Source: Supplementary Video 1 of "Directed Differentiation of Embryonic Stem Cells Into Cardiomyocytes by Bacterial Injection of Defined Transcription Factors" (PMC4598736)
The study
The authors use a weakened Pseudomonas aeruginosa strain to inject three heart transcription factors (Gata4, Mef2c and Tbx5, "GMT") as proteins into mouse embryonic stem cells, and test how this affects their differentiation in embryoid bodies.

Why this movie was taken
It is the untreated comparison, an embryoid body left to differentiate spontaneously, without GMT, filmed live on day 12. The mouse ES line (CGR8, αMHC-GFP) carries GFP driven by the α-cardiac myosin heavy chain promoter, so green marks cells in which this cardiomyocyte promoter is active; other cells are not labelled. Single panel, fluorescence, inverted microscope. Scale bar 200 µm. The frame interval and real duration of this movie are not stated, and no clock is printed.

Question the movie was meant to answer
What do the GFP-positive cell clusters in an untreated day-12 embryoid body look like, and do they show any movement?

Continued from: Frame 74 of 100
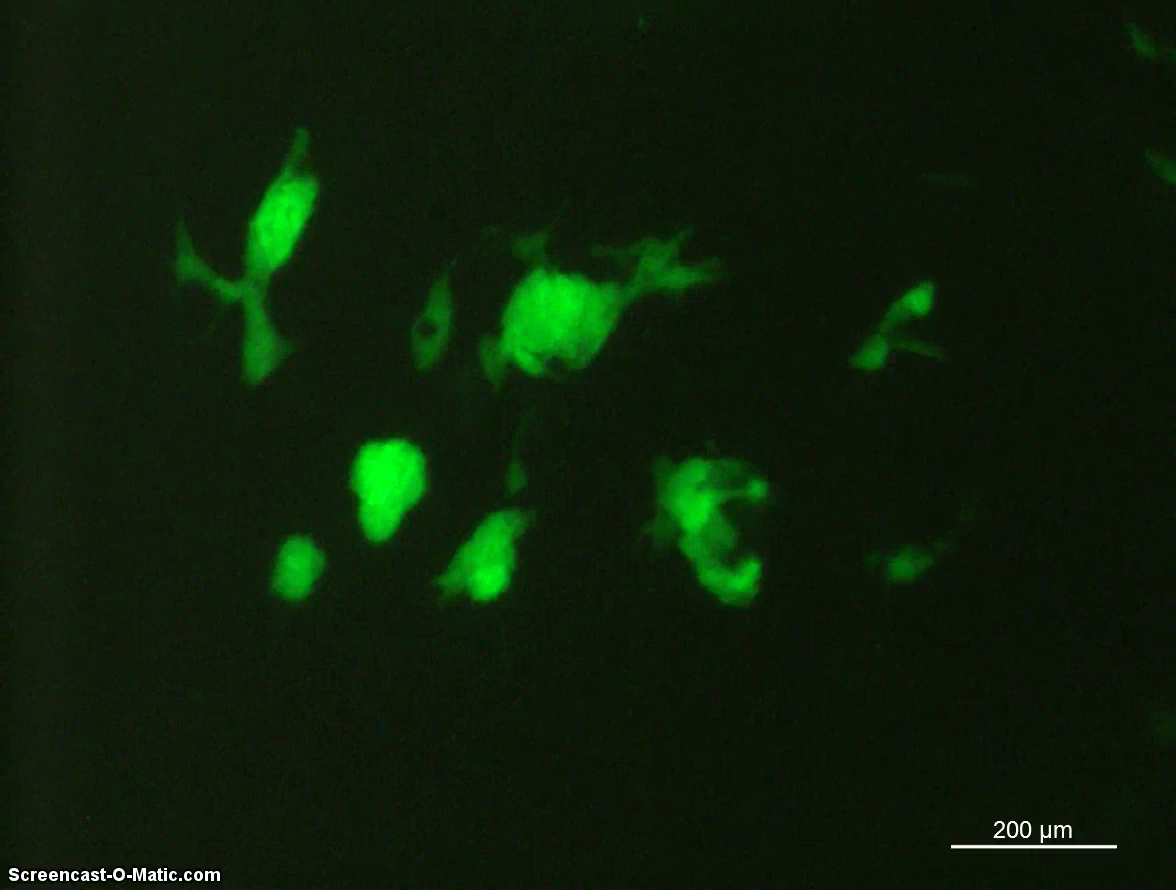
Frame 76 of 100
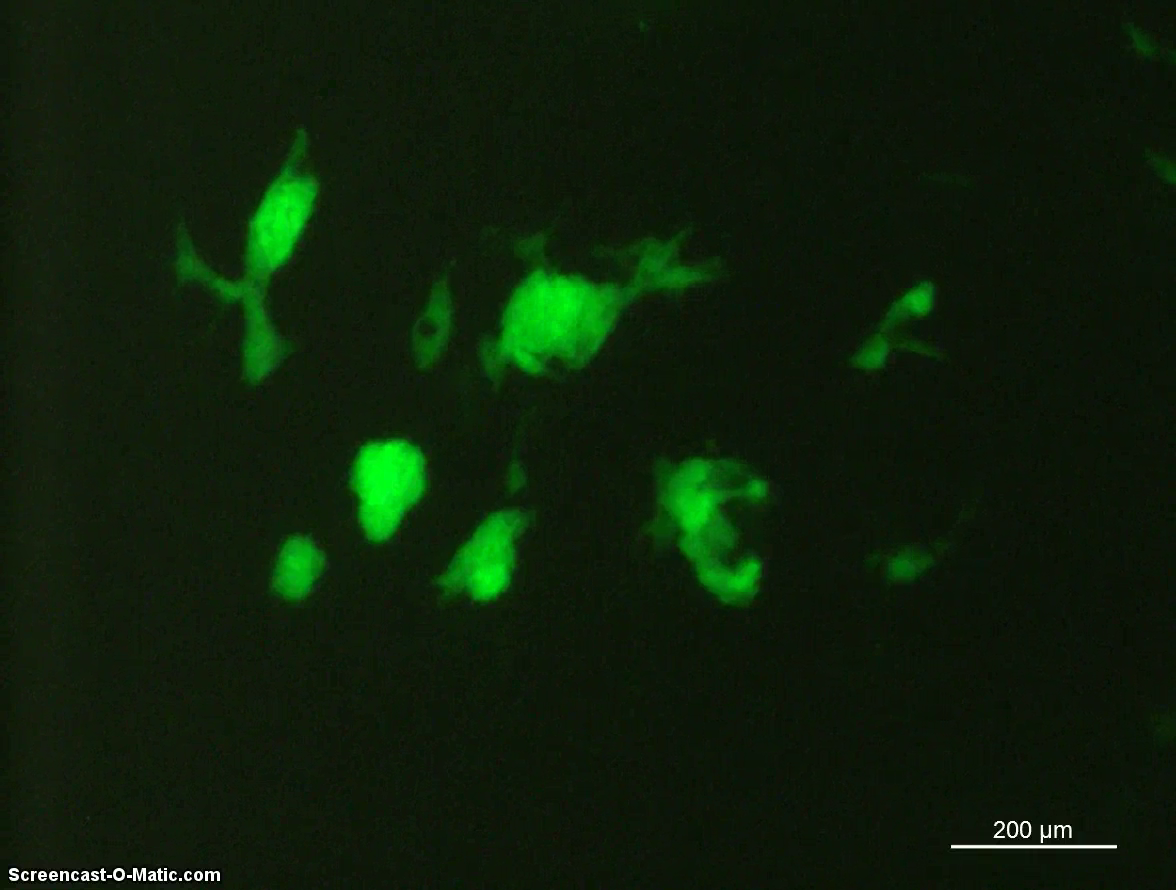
The large cardiac cluster reaches strong contraction at frame 76, its third beat, together with the compact mass. The cluster's upper and arm-side margins draw in by over 2 µm, its area falls by about 3%, and the root of the branched arm is pulled with it. The shape of the movement matches its two earlier beats, sliding toward the spindle-shaped cell, so the same group of cells or the same anchors probably set its direction each time.

The compact mass is drawn in by about 1 µm at its margins, as in its first beat. The spindle-shaped cell's GFP-poor spot and body don't follow, so its faint process toward the cluster either is slack or carries too little force to see.

The hook-shaped cluster, which started two frames after the large cluster in both earlier rounds, remains at rest so far.

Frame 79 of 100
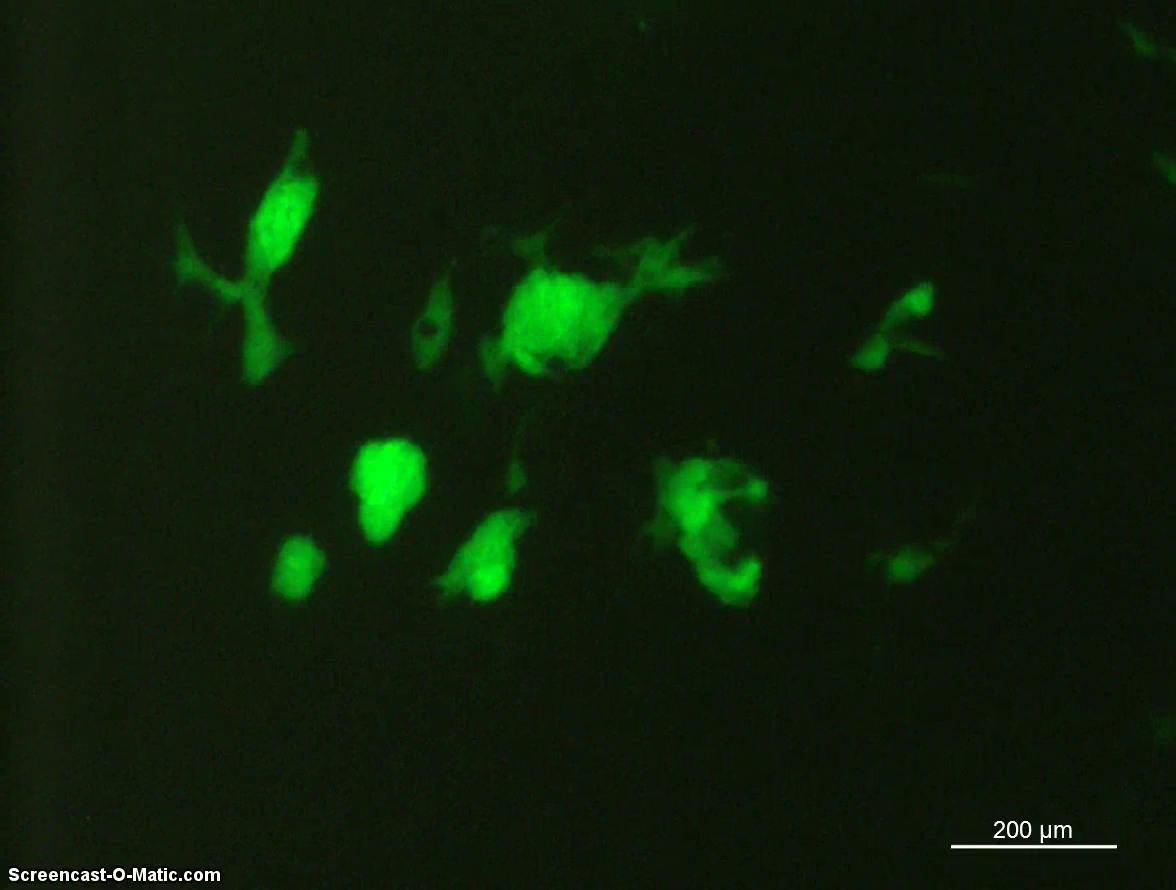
The large cluster and the compact mass relax together at frame 79 after holding their contraction through frame 78. Most of the inward shift is undone in one frame, with a small remainder, and the arm root moves back toward its resting place. This gives both islands another full beat.

In the same frame the lower dim cell at the field's edge is pulled outward again, its inner tip withdrawing by about 6 µm. This is its third such movement, roughly 24–27 frames after the last, and its timing relative to the large cluster again differs, so it probably follows a rhythm of its own or of cells outside the view.

The hook-shaped cluster has not contracted in this round, although it followed the large cluster by about two frames twice before. Either conduction to it failed this time, as it can across weak links, or the earlier order was a coincidence between separate pacemakers.

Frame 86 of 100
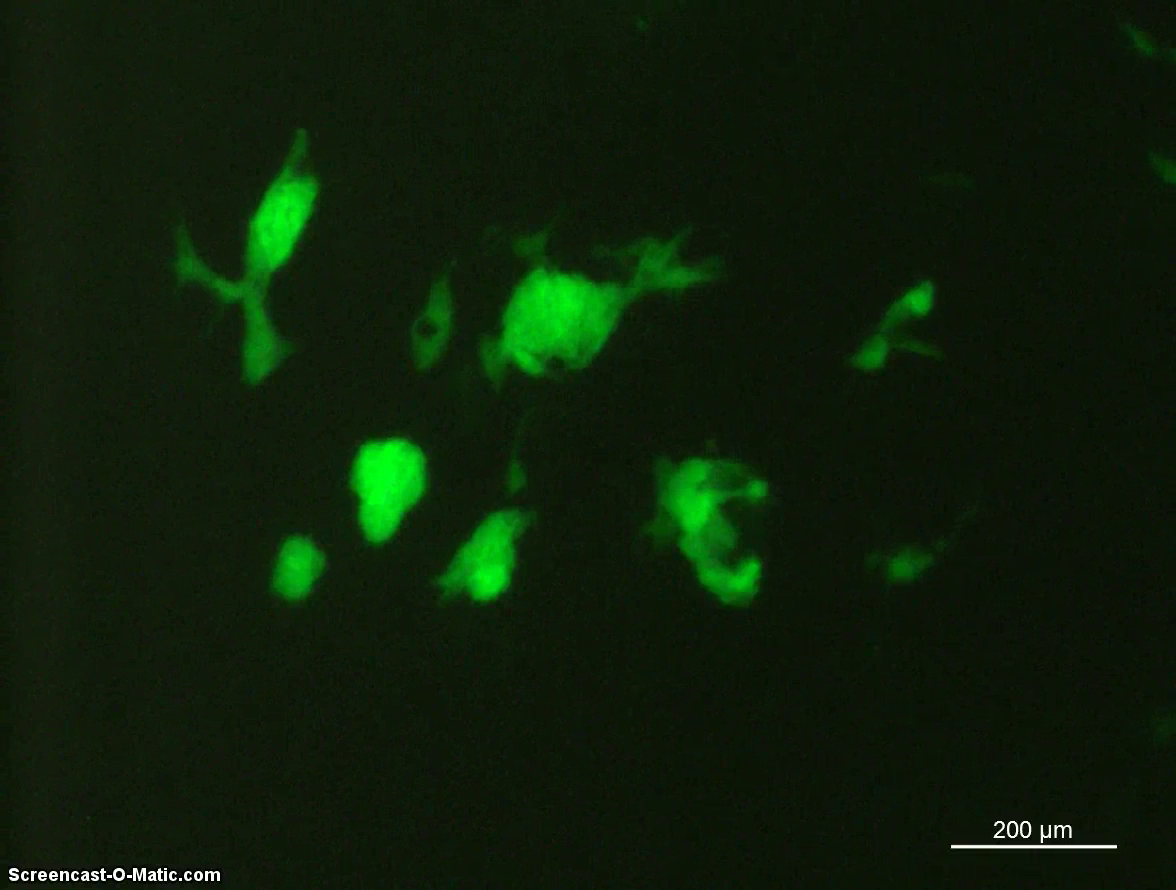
The edge cell completes its third out-and-back movement, holding its outward pull through frame 81 and springing back by several micrometres at frame 82. Three withdrawals of similar size and direction, each lasting only a few frames, make weak rhythmic contraction at or beyond the field's edge likely, though the cell's faintness leaves the amounts approximate.

The large cluster and the compact mass lose the last small remainder of their shortening by about frame 82 and then rest. The hook-shaped cluster stays relaxed, so it skipped this round altogether.

The forked group keeps its narrow junction and all three tips, and none of the beating islands visibly displaces it. The contractions are thus local, with force absorbed within each island, its anchors and perhaps unlabelled neighbours.

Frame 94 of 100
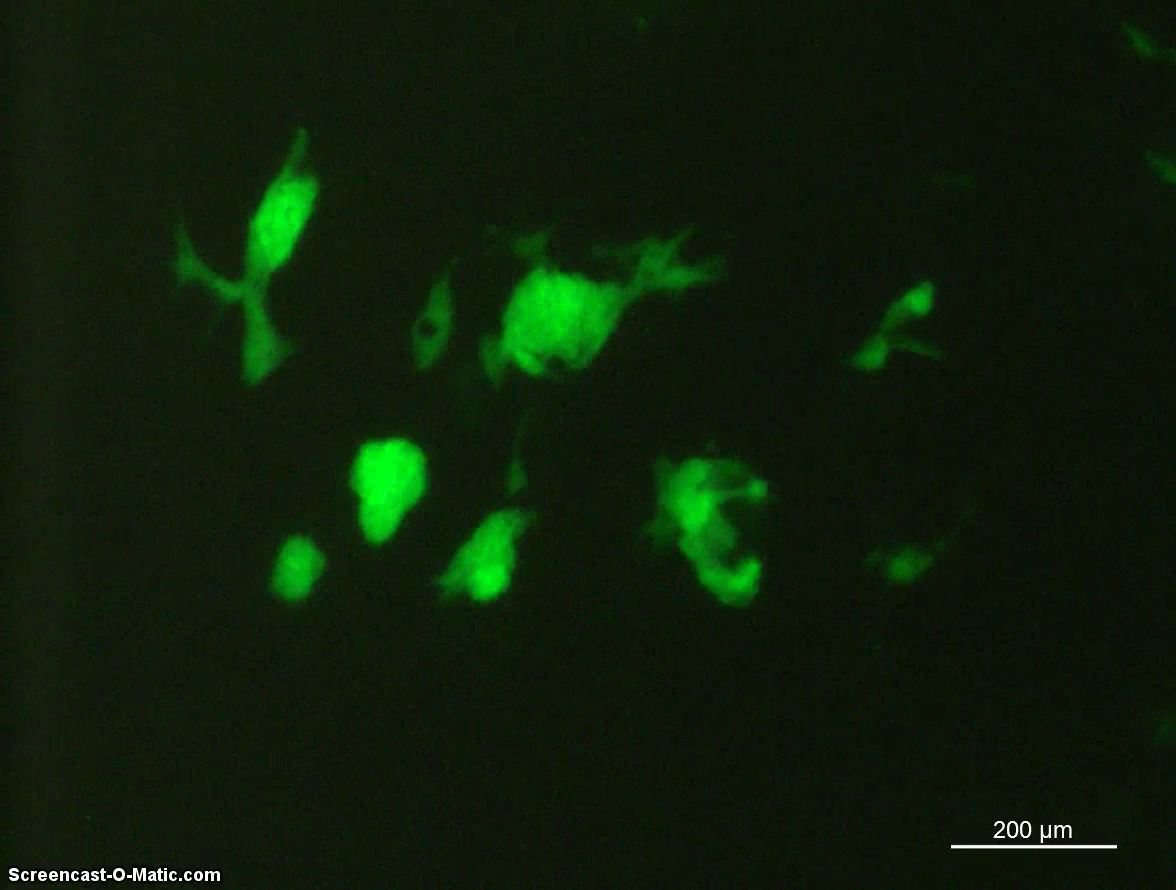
The cardiac islands are all at rest, in a third pause after the round of beats that ended near frame 82. The large cluster keeps its resting margins and arm root, the compact mass and hook-shaped cluster keep their outlines, and the edge cell stays near its inner position.

The hook-shaped cluster has now gone about forty frames without contracting, longer than the 37 frames between its two beats. Its rhythm is either irregular or dependent on a signal that no longer gets through; at rest the two look the same.

The αMHC-GFP signal shows no change linked to beating or silence, as expected of a stable reporter that follows gene expression over hours and not excitation from moment to moment.

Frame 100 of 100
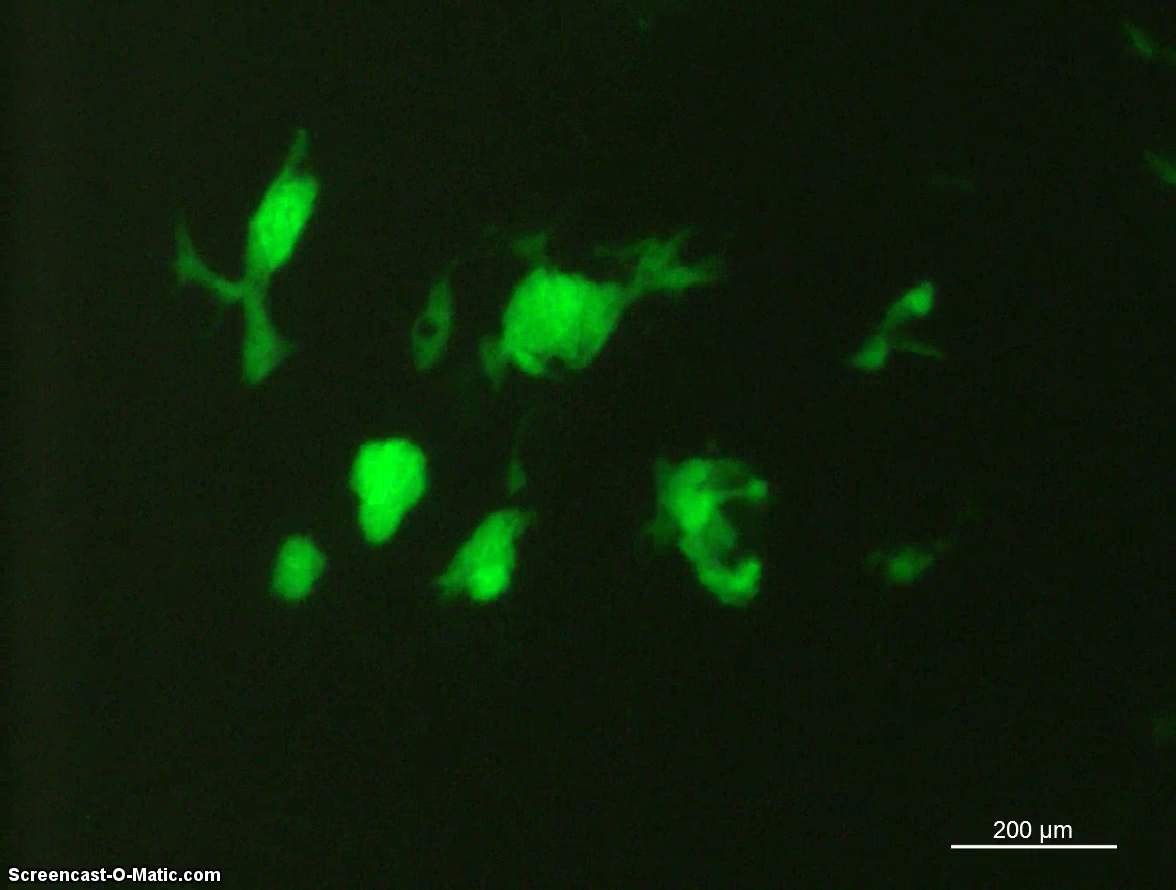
The cardiac islands end the record at rest, with αMHC-GFP retained and no further beat after the round that ended near frame 82. The large cluster, the compact mass, the hook-shaped cluster and the edge cell all keep their relaxed positions.

Over the whole record the large cluster beat three times, the compact mass and the hook twice each, and the edge cell was pulled and released three times. Each contraction shortened its island by only a few micrometres or less and recovered fully, so these untreated cells include working cardiomyocytes whose beats are weak, infrequent and out of step with one another.

The forked group, the smaller compact masses, the small branched group and the spindle-shaped cell never showed a beat. Immature sarcomeres, missing pacemaker input or firm anchorage could each explain that, and twitches below about half a micrometre could be missed. Beat rates remain unknown without the frame interval.

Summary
In this untreated embryoid body, some mouse ES cells have switched on the αMHC promoter and accumulated GFP in about ten separate islands, from compact masses to thin, branched or spindle-shaped cells. Several of them beat. The large cluster contracts three times (about frames 13–17, 50–51 and 74–78), the larger compact mass below the spindle-shaped cell twice (47–51 and 74–78), and the hook-shaped cluster twice (15–18 and 52–55). A dim cell at the field's edge is pulled outward and released three times (about 25–29, 52–56 and 79–81), by its own shortening or by cells outside the view. Margins move only about 1–4 µm and recover fully, with longer pauses between.

Each island repeats the same pattern of movement, as expected if the same sarcomere-bearing cells pull against the same anchors. The large cluster drags the root of its branched arm while the arm tips stay put. The islands are not in step: the hook followed the large cluster by two frames twice and then skipped a round, and the compact mass led it once, matched it once and was silent once. Separate slow pacemakers, or weak links through unlabelled cells, could both give this. The forked group, the smaller compact masses, the small branched group and the spindle-shaped cell show no beat.

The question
The movie answers it. The αMHC-GFP-positive clusters are scattered, unequal islands, the largest about 140 µm across, and yes, some of them move: three clusters show weak, brief, repeated contractions, and the edge cell probably does as well. Compare frames 12 and 13 or 49 and 50 for the large cluster, 46 and 47 for the compact mass, and 51 and 52 for the hook. Spontaneous beating fits other work, in which αMHC-GFP mouse ES cultures contain contracting clusters by about day 8 (PMC1896009).

The identity of the movie is also safer than it seemed. Videos 2 and 3 show the same broad, GFP-positive network, and Video 3 is listed as GMT-treated, so this different field of isolated islands is the untreated one. In Video 2 the regions checked across the sheet contract within a few frames of each other, about every 16 frames, against 24–37 frames between beats here. That is only a comparison of file frames, since neither real frame rate is stated, and one field of each cannot establish what GMT changes. Real beat rates stay unknown, and twitches below about half a micrometre would be missed.

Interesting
First, neighbouring islands beat at different times and in a changing order. I'm confident of the timing in frames, not of the cause. In neonatal rat cultures, fibroblasts have conducted excitation between cardiomyocyte strands over up to 300 µm (PMC10538996), so a weak, sometimes failing path is possible; independent pacemakers are the alternative. Calcium imaging while pacing one island, with and without a gap-junction blocker, would separate these.

Second, some αMHC-positive islands beat and others never visibly do, although all carry the reporter. Bright mass alone isn't the difference, because the bright body of the forked group stays still. Immature sarcomeres, lack of pacemaker input or firm anchorage are guesses. α-Actinin staining and calcium imaging of the still islands, followed by electrical pacing, would tell whether they lack excitation or force.

Third, the branched arm beside the large cluster is pulled at its root while its tips hold. I'm fairly sure of this; it suggests that the arm absorbs the force by stretching between the beating mass and its own adhesions. Cutting the arm with a laser, or tracking beads in a soft substrate, would show how much load it carries.

